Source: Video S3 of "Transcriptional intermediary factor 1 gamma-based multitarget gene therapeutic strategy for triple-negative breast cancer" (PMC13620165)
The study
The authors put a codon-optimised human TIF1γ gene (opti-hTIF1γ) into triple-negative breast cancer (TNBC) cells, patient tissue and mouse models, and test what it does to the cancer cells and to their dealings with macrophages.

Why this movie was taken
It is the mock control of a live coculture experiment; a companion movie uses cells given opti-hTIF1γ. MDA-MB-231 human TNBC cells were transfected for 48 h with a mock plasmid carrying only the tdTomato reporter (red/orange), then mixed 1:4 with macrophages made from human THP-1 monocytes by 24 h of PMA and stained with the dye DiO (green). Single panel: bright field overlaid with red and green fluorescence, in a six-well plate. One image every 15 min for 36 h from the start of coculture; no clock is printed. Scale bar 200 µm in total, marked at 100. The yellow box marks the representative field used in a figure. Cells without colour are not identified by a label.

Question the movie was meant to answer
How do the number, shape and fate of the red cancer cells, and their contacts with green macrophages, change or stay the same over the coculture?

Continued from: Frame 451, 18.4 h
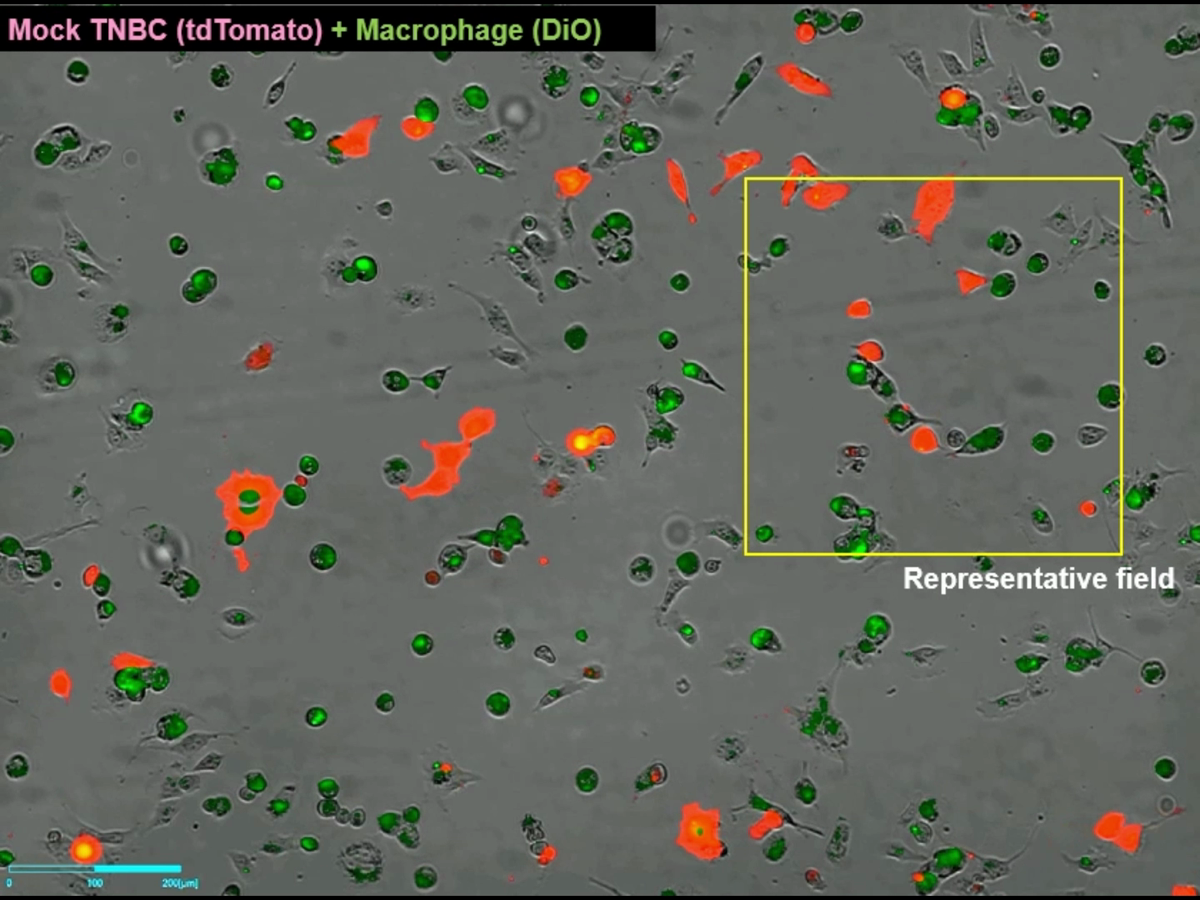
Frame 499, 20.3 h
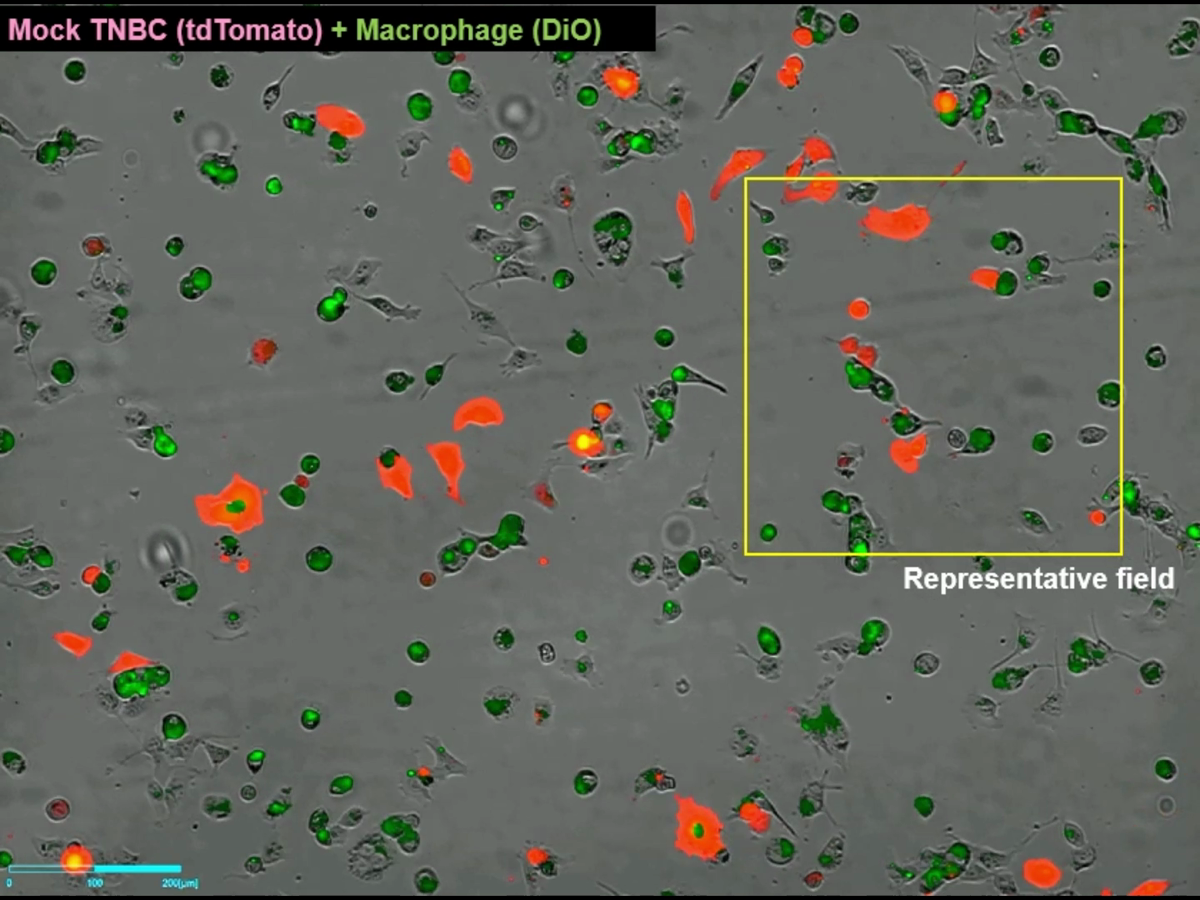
The mock-transfected cancer cells divide while touching macrophages. In the representative field, the cell rounded on top of the macrophage cluster cleaves at 19.3 h and lies as two smaller bodies by 19.6 h. The cell on the lower contact stays a sphere from 18.4 to 19.8 h, lengthens at 20.1 h and is two-lobed at 20.3 h. Rounding followed by cleavage supports mitosis in both, so contact with macrophages does not block it here. Above the field, another cell compacts and looks double at 20.3 h; division is possible, but blebbing is not excluded.

In the central group, the upper cell breaks contact by 18.7 h and spreads a broad crescent-shaped front. The lower body bends into two arms and separates by 20.0 h, with one cell keeping its macrophage contact; these are probably daughters of the cell that rounded near 13 h.

Near the top, one cancer cell stretches along a macrophage and leaves it by 19.3 h, while a bright-cored cell travels roughly 130 µm and joins another macrophage cluster. The polygonal pair withdraws its shared tail, leaving small tdTomato-positive pieces beside a macrophage; tearing or macrophage nibbling could explain them.

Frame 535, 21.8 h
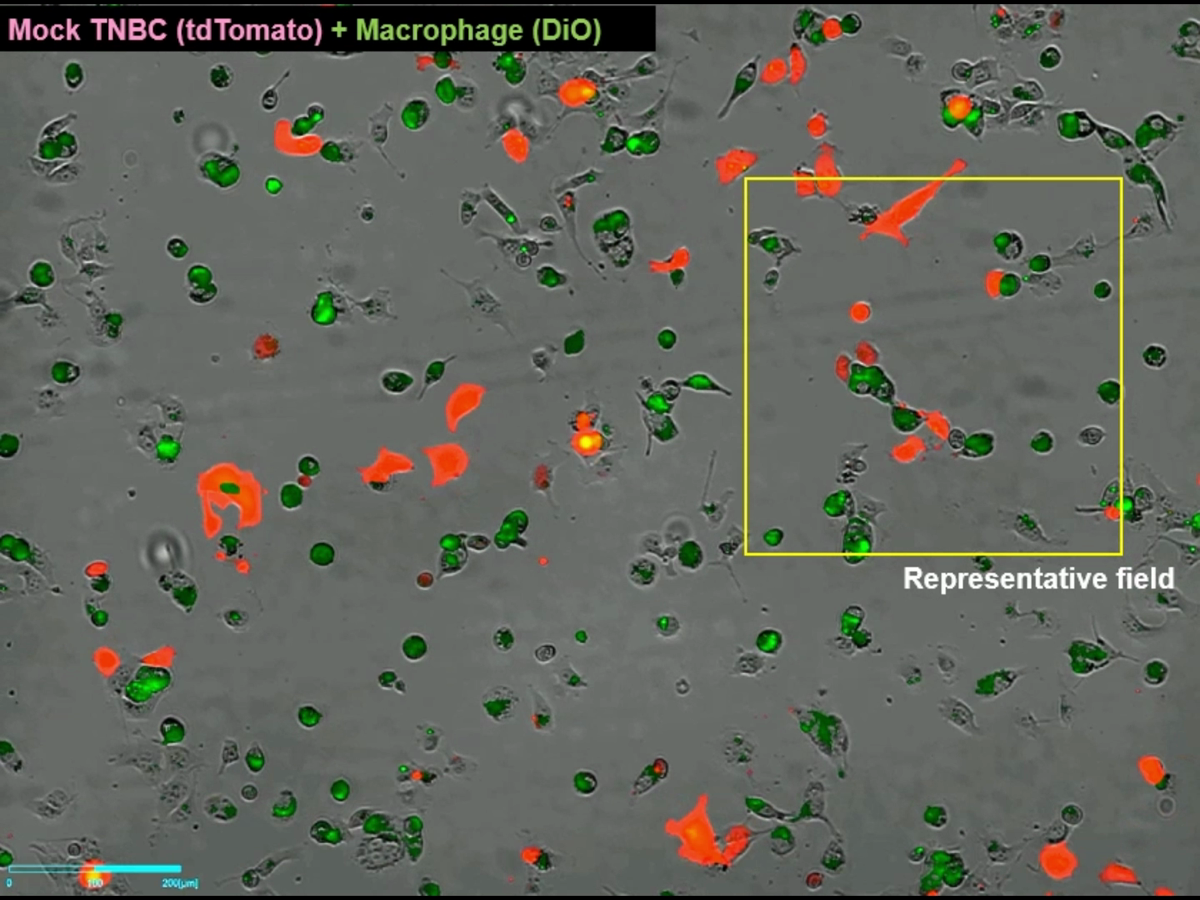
The mock-transfected cancer cells finish two divisions and continue to repolarise around macrophages. In the representative field, the two-lobed body on the lower macrophage contact opens into two equal lobes by 20.6 h, bends around the macrophage and parts by 21.6 h. Coming straight after rounding, this is well supported as division. The smaller pair on top of the cluster stays there as two dimmer bodies, as expected when one cell's reporter is shared. Above the field, the double round body becomes two cells by 21.8 h, which favours division over blebbing.

The polygonal pair extends two arms around a bare gap, probably by uneven lamellipodial growth. Its DiO-like centre nearly vanishes around 21.3 h as the outline narrows and returns by 21.8 h. A similar broad cell near the bottom shows the same waxing and waning with its own width, so neither change reports uptake or digestion.

Near the top, a cancer cell curls around a macrophage and stays bright. Above the brightest central cell, a small tdTomato-positive body turns ragged by 21.6 h: early death is possible, but unproven.

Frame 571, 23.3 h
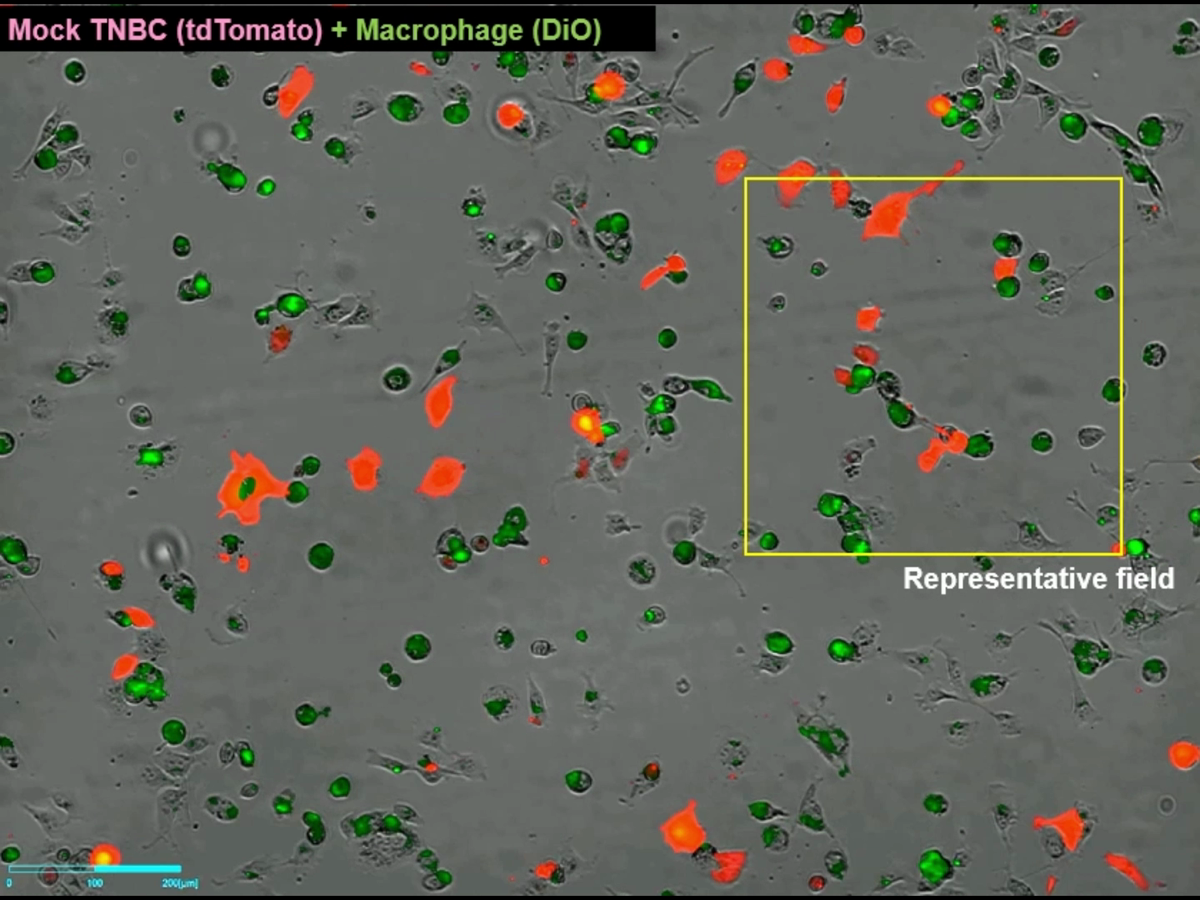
The mock-transfected cancer cells keep making and breaking macrophage contacts without clear loss of bright cells. The polygonal pair closes the gap between its arms by 22.5 h and pushes a pointed protrusion to a macrophage pair by about 23.0 h. The cancer cell curled around a macrophage near the top straightens and crawls off it by 23.3 h, so wrapping there was reversible. A nearby cell rounds up late, which could be mitotic entry or detachment.

The small body beside the brightest central cell is not lost: it tapers against its partner around 22.3–23.0 h and lies on the other side of it by 23.3 h, next to a macrophage. Below them, two dim tdTomato patches lie in spread cells, most likely thin, weakly expressing cancer cells.

In the representative field, the two daughters on the lower contact touch again in a branched outline. The isolated round cell becomes angular, and another cancer cell now sits between two macrophages, still bright. Unlabelled spread cells now cover about twice the area they did at the start, probably in part because untransfected cancer cells are multiplying.

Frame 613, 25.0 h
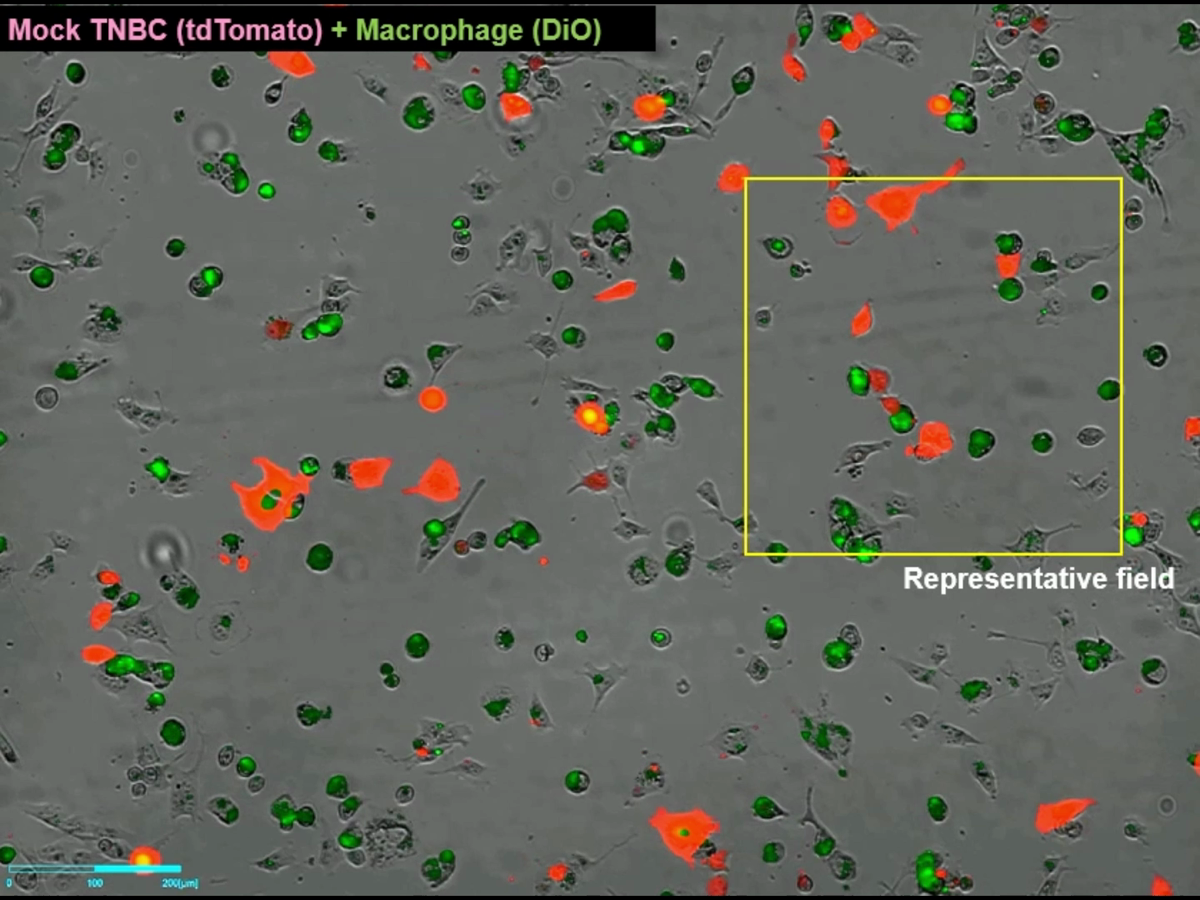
The mock-transfected cancer cells keep cycling between spread and rounded shapes and swapping macrophage partners, still without clear killing. In the central group, the tapered cell retracts by about 24.1 h and is still a bright sphere at 25.0 h, which fits mitotic entry or loss of adhesion. The cell that rounded near the top becomes angular again without visibly dividing, so rounding there was not mitosis. The cancer cell beside the representative field thins and detaches from its macrophage by 25.0 h.

Inside the field, the two small daughters on the cluster straddle a macrophage, then shift to one side and lie between two macrophages. The lower daughters gather into one lobed outline and leave their macrophage.

The polygonal pair reopens its gap and partly surrounds a macrophage at its side. The broad cell near the bottom shows its DiO-like centre again by 23.8 h as it widens, which again follows cell spread rather than uptake.

Below the brightest cell, a dim tdTomato-positive cell is angular and sends out long processes, more like a weakly expressing cancer cell than a macrophage holding debris.

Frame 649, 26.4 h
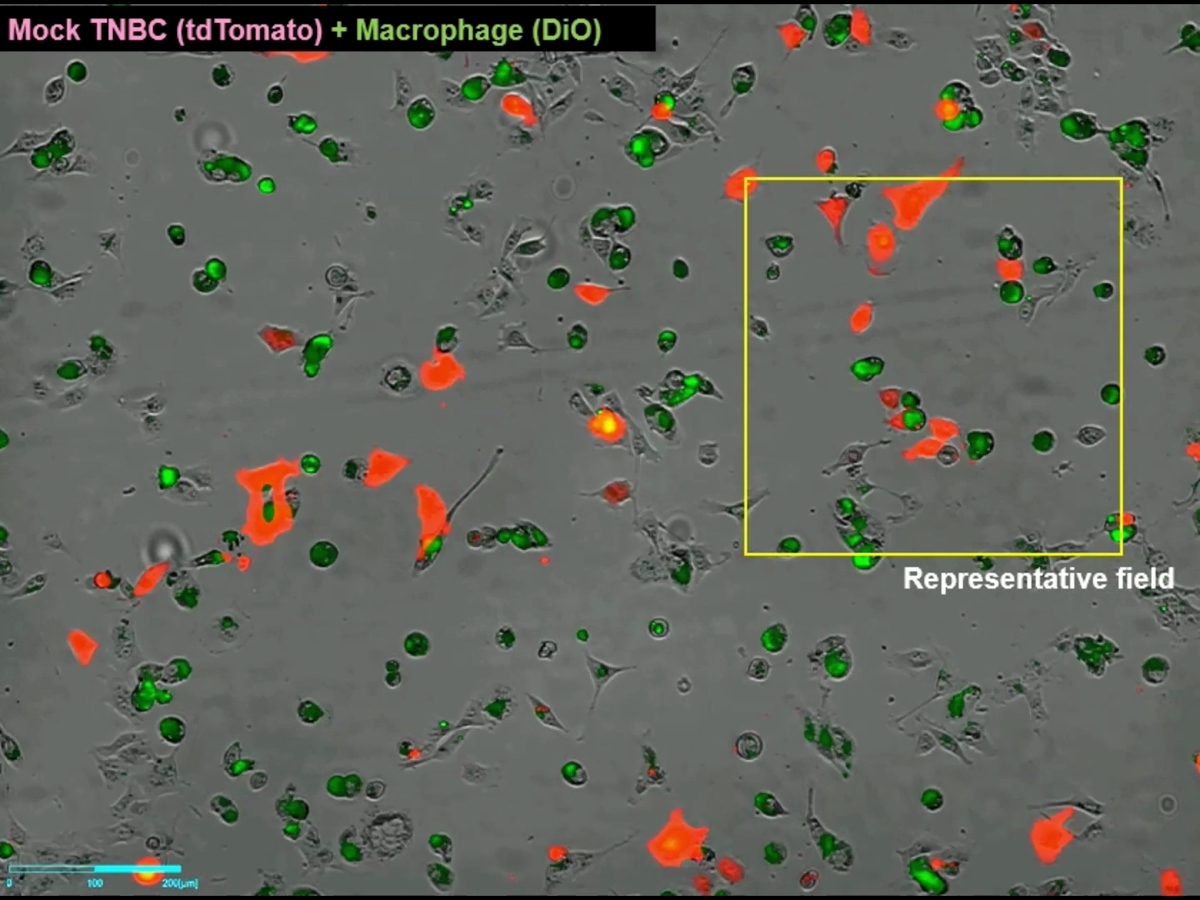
The mock-transfected cancer cells remain mobile and one is finishing mitosis, but a bright one is abruptly reduced beside a macrophage. Near the top, the bright-cored cell attached to a DiO-bright macrophage loses half its visible area between 25.2 and 25.5 h, from about 1,100 to 540 µm², and is near 400 µm² by 26.4 h. Its core dims too, and the remainder stays fixed to the macrophage. Rupture, biting or the start of engulfment would fit; masking alone would not explain the lasting loss.

The bright sphere in the central group lengthens at 25.2 h, is two-lobed by 25.5 h and re-spreads toward a macrophage by 26.4 h. This supports mitosis, although without separate daughters failed cytokinesis remains possible. The cell below it stretches onto a tailed macrophage.

In the representative field, two cancer cells move in from above, the lower daughters open into two elongated bodies, and a macrophage leaves the dimmer pair. The polygonal pair narrows around its shared border, which shows as a pale line across the joint outline.

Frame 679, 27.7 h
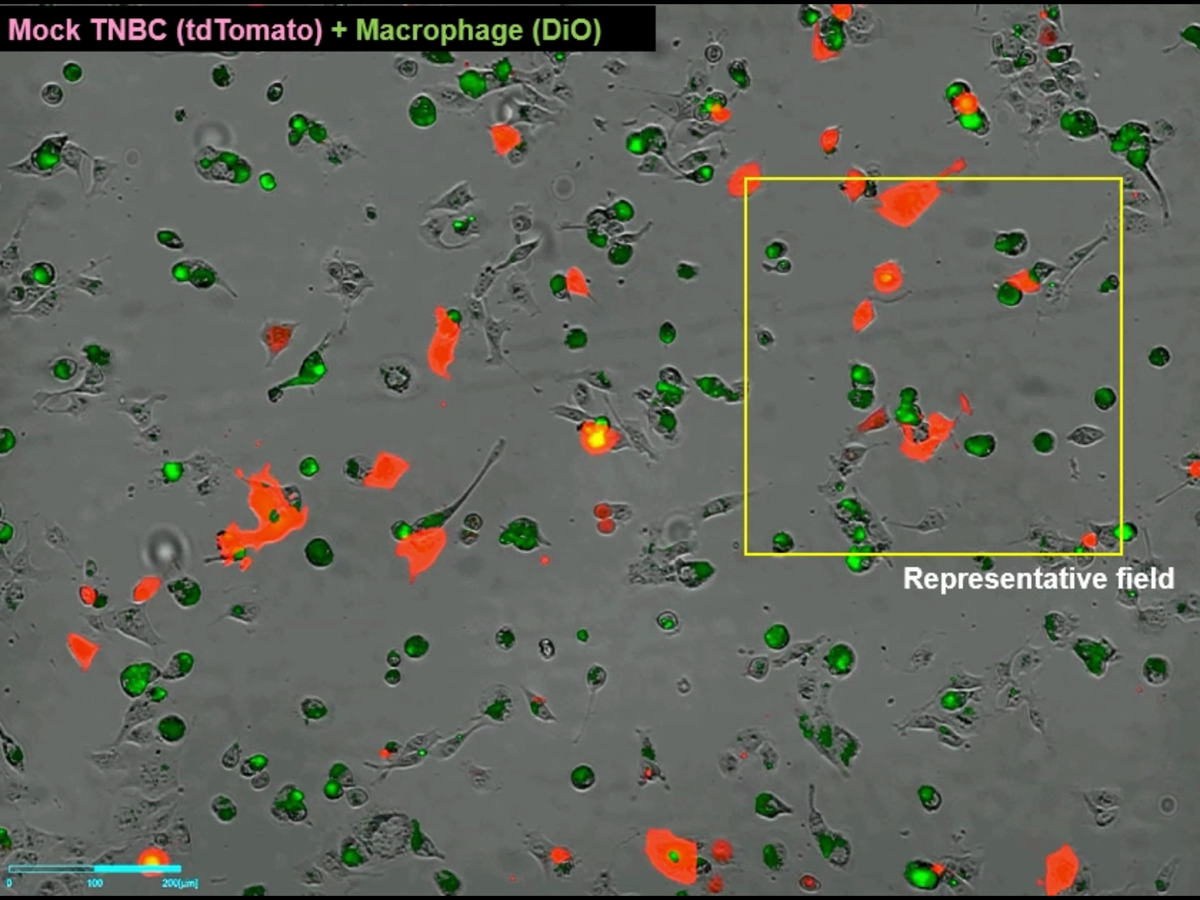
The mock-transfected cancer cells keep remodelling their macrophage contacts, and a dim one divides. Below the brightest cell, the dim, angular tdTomato-positive cell rounds at 27.2 h, is briefly irregular, then forms two equal round bodies at 27.7 h. Clean halving after rounding makes mitosis more likely than apoptosis and marks it as a weakly expressing cancer cell.

Near the top, the reduced bright-cored cell stays pinned to its macrophage, just under 400 µm², and the two move together, overlapping at 26.9 h. This is now lasting attachment with partial enclosure possible. Nearby, another cancer cell rounds by 26.9 h and re-spreads undivided by 27.7 h, so rounding alone does not predict mitosis.

The polygonal pair pushes a broad arm toward another macrophage as its body narrows. A compact macrophage beside another dim cancer cell sends out a long process and repolarises into a spindle. In the representative field, one cancer cell shifts up to a macrophage and another slides off its upper macrophage partner; both stay bright.

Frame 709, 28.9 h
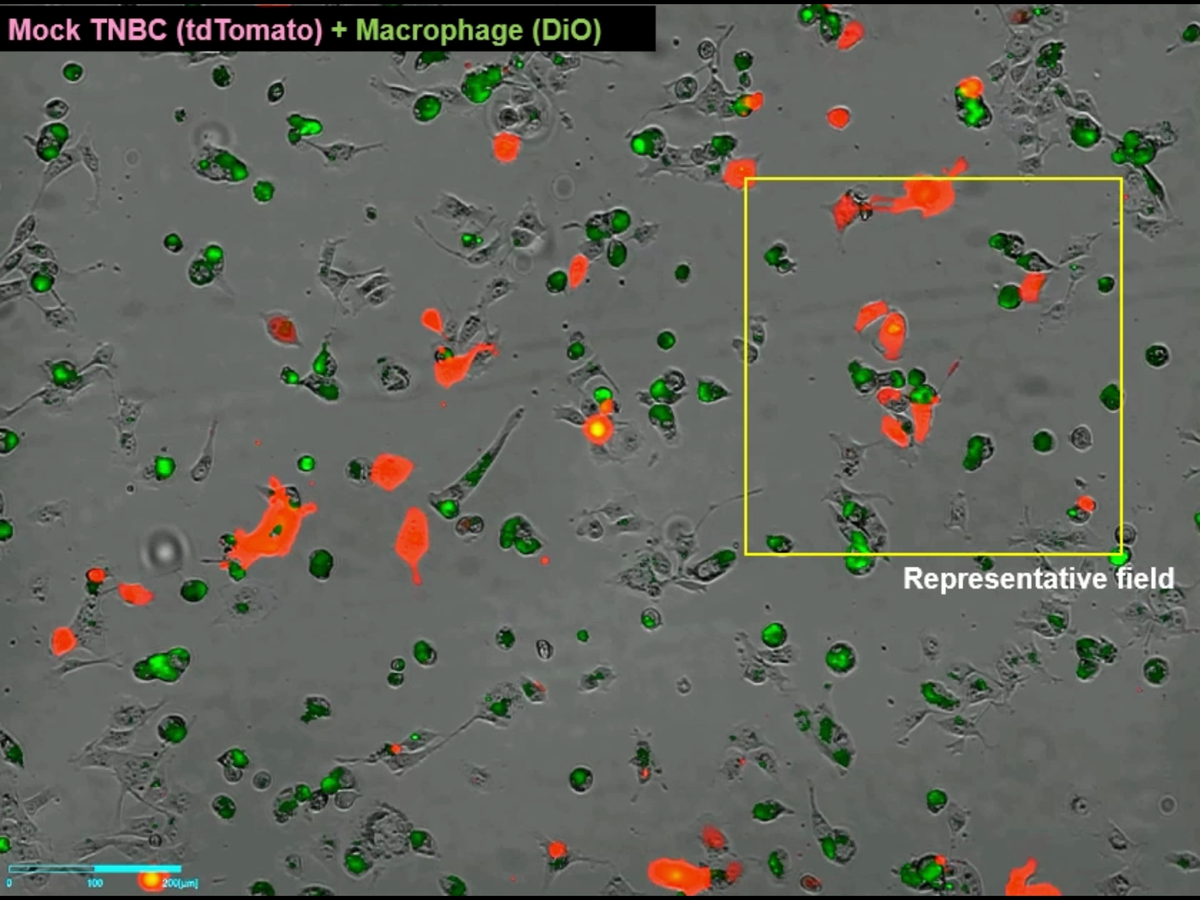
The mock-transfected cancer cells stay motile, and two divisions resolve into daughters. The two dim round bodies below the brightest cell flatten from 27.9 h and by 28.5 h are intact, spread cells in bright field while their tdTomato nearly vanishes. Weak reporter thinned out over a flat cell explains the fading better than rupture, and shows that some apparently unlabelled spread cells are dim cancer cells.

In the central group, the body that is probably the cell that rounded near 25 h pinches apart, leaving a small oval cell and a larger stretched one by 28.7 h, as delayed separation of daughters would. The cell below detaches from the tailed macrophage by 28.9 h, both intact. Near the top, the reduced bright-cored cell still travels with its macrophage, at about 350 µm².

In the representative field, two cancer cells spread side by side. At its upper edge, another pair becomes linked by thin tdTomato-positive strands, probably protrusions or retraction fibres, while the cells on the macrophage cluster regroup, still bright.

